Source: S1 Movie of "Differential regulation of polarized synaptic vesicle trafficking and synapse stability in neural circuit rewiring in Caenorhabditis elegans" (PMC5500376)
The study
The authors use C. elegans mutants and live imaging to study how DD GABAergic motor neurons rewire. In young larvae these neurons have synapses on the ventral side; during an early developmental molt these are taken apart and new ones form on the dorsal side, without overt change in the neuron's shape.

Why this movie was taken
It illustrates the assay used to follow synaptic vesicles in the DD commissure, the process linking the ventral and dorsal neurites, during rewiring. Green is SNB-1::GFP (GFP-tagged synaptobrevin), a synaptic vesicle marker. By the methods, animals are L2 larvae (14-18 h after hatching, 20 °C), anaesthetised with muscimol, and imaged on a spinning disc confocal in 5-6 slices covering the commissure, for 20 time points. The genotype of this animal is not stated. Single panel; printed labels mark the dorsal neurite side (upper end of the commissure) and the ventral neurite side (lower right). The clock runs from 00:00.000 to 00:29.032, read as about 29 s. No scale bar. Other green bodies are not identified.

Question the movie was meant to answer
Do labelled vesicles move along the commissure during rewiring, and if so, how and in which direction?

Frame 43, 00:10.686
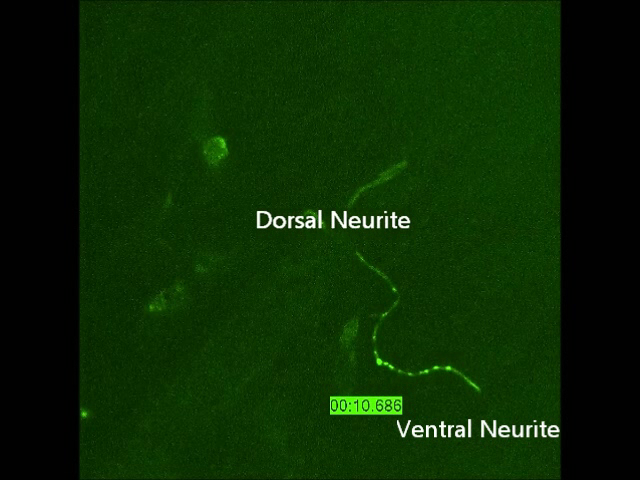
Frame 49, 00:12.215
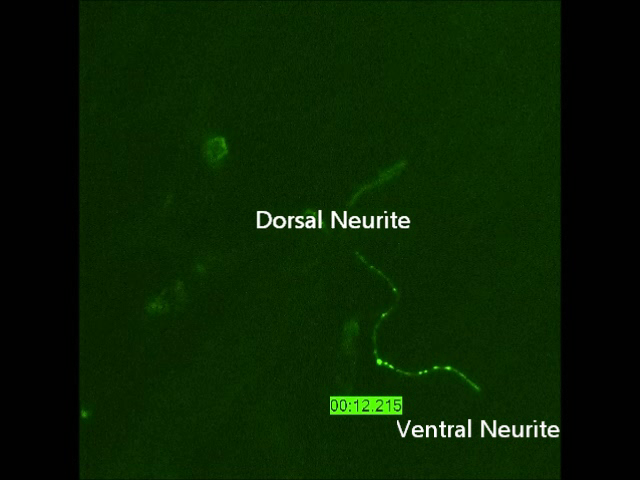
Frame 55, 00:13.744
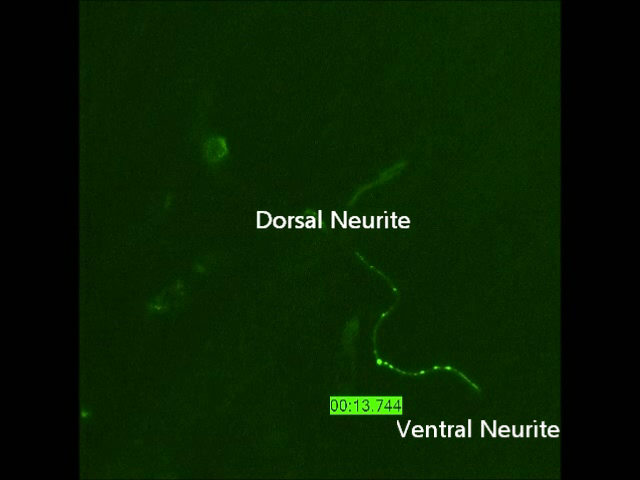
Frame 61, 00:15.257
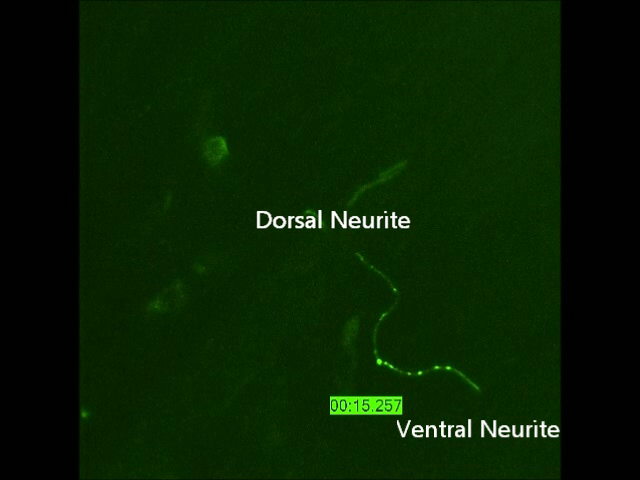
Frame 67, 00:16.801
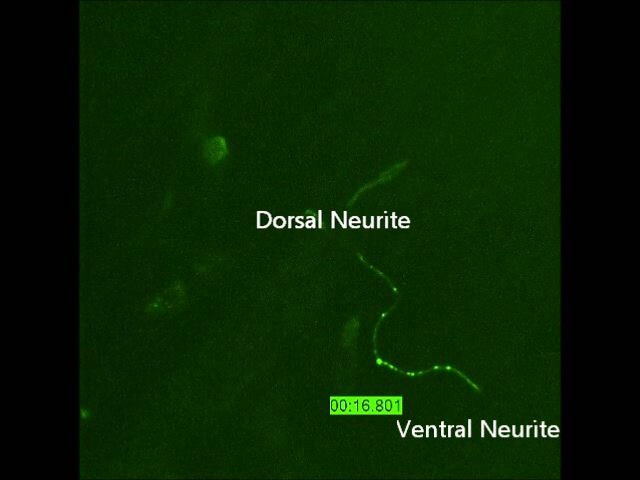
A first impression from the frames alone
Small vesicle groups creep dorsally between fixed clusters, probably too slowly for a continuous motor run. Seen: the main bright spot on the bend side of the ventral pair at 10.7 s is replaced at each later time point by spots nearer the bend. By 29.0 s the signal lies almost two ventral-pair spacings closer to the bend, while the pair and the bend cluster keep their places. That is roughly a tenth of the visible commissure in 18 s. Known: kinesin-driven cargo on a sustained run typically moves at around a micrometre per second. Inference: unless this commissure is much longer than expected for an L2 (there is no scale bar), the average drift is well below a continuous run. Brief motor engagement, a tug-of-war, or repeated capture and release could produce it. Merging and the 1.5 s gaps mean it may not be one group throughout. It is the best evidence in the movie for directed movement during rewiring.

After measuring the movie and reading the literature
Vesicle packets move toward new synapses in hops
In one rewiring worm nerve cell, two bright packets of a synaptic vesicle marker move from the old (ventral) side toward the new (dorsal) side in short hops broken by pauses, while neighbouring clusters stay put.

DD neurons move their synapses from the ventral to the dorsal side in early larval life. This movie follows a synaptic vesicle marker along the process joining the two sides. The first reader saw signal shifting dorsally between fixed clusters and thought it too slow for a continuous motor run. What would settle the cause (motor mutants, other animals, faster imaging, a scale) is not available, so only the movement is tested here.

The shift is real: 2 of 2 bright packets in one gap, in one animal, go dorsally. A straightened kymograph shows fixed clusters as vertical lines and a sloping track between them. The bend-side member of the ventral pair bulges dorsally, then a packet travels from 188 to 156 px over about 20 s. From 10.7 s it covers two pair spacings and a tenth of the visible path, as the reader estimated. Flanking clusters hold position to 0.15-0.20 px. Visited places are dim just before, bright on arrival and dim after, which rules out fixed sites lighting in turn. The dorsal bias survives a scan of the whole process corrected for picking the best window (p = 0.0017), and a centroid needing no tracking agrees, at about half the tracked speed.

The interpretation needs correcting. This is not a steady creep: 3 of 13 steps are 6-7 px and 6 of 13 are under 1 px, including 4.6 s at one spot. The leader appears to halt and the second packet to catch up, though links at 10.7-15.3 s are ambiguous. Plausible calibrations give a mean of 0.10-0.23 um/s and fastest steps of 0.3-0.7 um/s. Only the upper end reaches ordinary kinesin speed (0.5-1.5 um/s). Short runs plus pauses fit best. Opposing motors, microtubule ends, capture and actin remain untested as pause causes; 0 of 13 clear reversals mildly disfavours strong tug-of-war.

Dim spots elsewhere were too faint to track well; one seems to move ventrally, in line with the legend's "bidirectionally".

The paper reports about 11 movers, about 75% anterograde. No vesicle speed, pause or kymograph was found in its text or any of its figures. Run-and-pause vesicle transport is described in other C. elegans neurons and rat neurons. The authors' earlier DD paper could not be found.

Whether the old cluster sheds the packets is open. Cluster plus gap signal is the same at start and end (19.9, 20.0%), but rises to 22.9% in between, which shedding alone cannot explain. This is a clear example of a known process with a small kinetic detail.

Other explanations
Pause causes 1-3 are not exclusive; none is tested here.
1. Kinesin-dynein tug-of-war: about 25% as contributor. For: the paper's model (Fig 3D). Against: 0 of 13 steps is a clear reversal.
2. Capture at resident sites: about 30% as contributor. For: packets are seen at 174-177 px, beside a dim permanent spot at 176 px. Against: the longest pause, at 167 px, had no resident cluster.
3. Actin-linked bouts plus diffusion, as in mammalian axons (PMC7578807): about 10%. No actin label; slow mean speed is compatible; one-way steps are not what diffusion predicts.
4. Fixed sites brightening in turn: under 3%.
5. Drift, stretch, focus or display scaling: under 2%. Clusters on both sides fixed to 0.2 px; brightness scaling does change between time points but cannot move a spot.
6. Chance: about 1%; corrected p = 0.0017 over all windows.

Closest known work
Nearest: PMC5500376 (source, passages and all figures opened). Same neuron, marker, stage and dorsal majority. Left as new: only the timing of two packets (hops, one 4.6 s pause, slow mean).
Nearest for the timing: PMC7873188 (passages opened). C. elegans DA9 motor neuron, GFP::RAB-3 vesicle precursors pause at microtubule ends, reversals at or under about 5%. Same run-pause kind; adult, different neuron, mostly short pauses, no rewiring.
PMC4199485 (passages opened): C. elegans touch neurons, GFP::RAB-3 run length, velocity and pause frequency; no rewiring.
PMC3103415 (passages opened): rat cortical neurons, saltatory vesicle-protein packets, mean about 0.2 um/s, maximum near 1 um/s; pauses defined as at least 10 s.
PMC7578807 (passages opened): mammalian vesicles leave synaptic clusters in about 1 um actin-based bouts; mechanism not tested here.
PMC8659337 (passages opened): UNC-104 transport; no useful speed in the passages returned.
PMC8265810 (passages opened), PMC4980115 (search abstract only): DD synapse removal, no vesicle kinetics found.
The authors' earlier DD transport paper (ref 11) did not appear in searches and may report kinetics I could not see.

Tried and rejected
Rejected: sites brightening in turn, drift or stretch, constant-speed creep (2.2 px residual), chance choice of region (corrected p = 0.0017).
Inconclusive: intensity balance for cluster shedding (conserved start to end, not in between).
Found nothing: net bias elsewhere on the process after correction, but spots there are dim and fast ones would be missed at 1.5 s, so this is weak evidence of absence.
Could not run: replication, genotype or stage comparison, calibration, faster imaging.

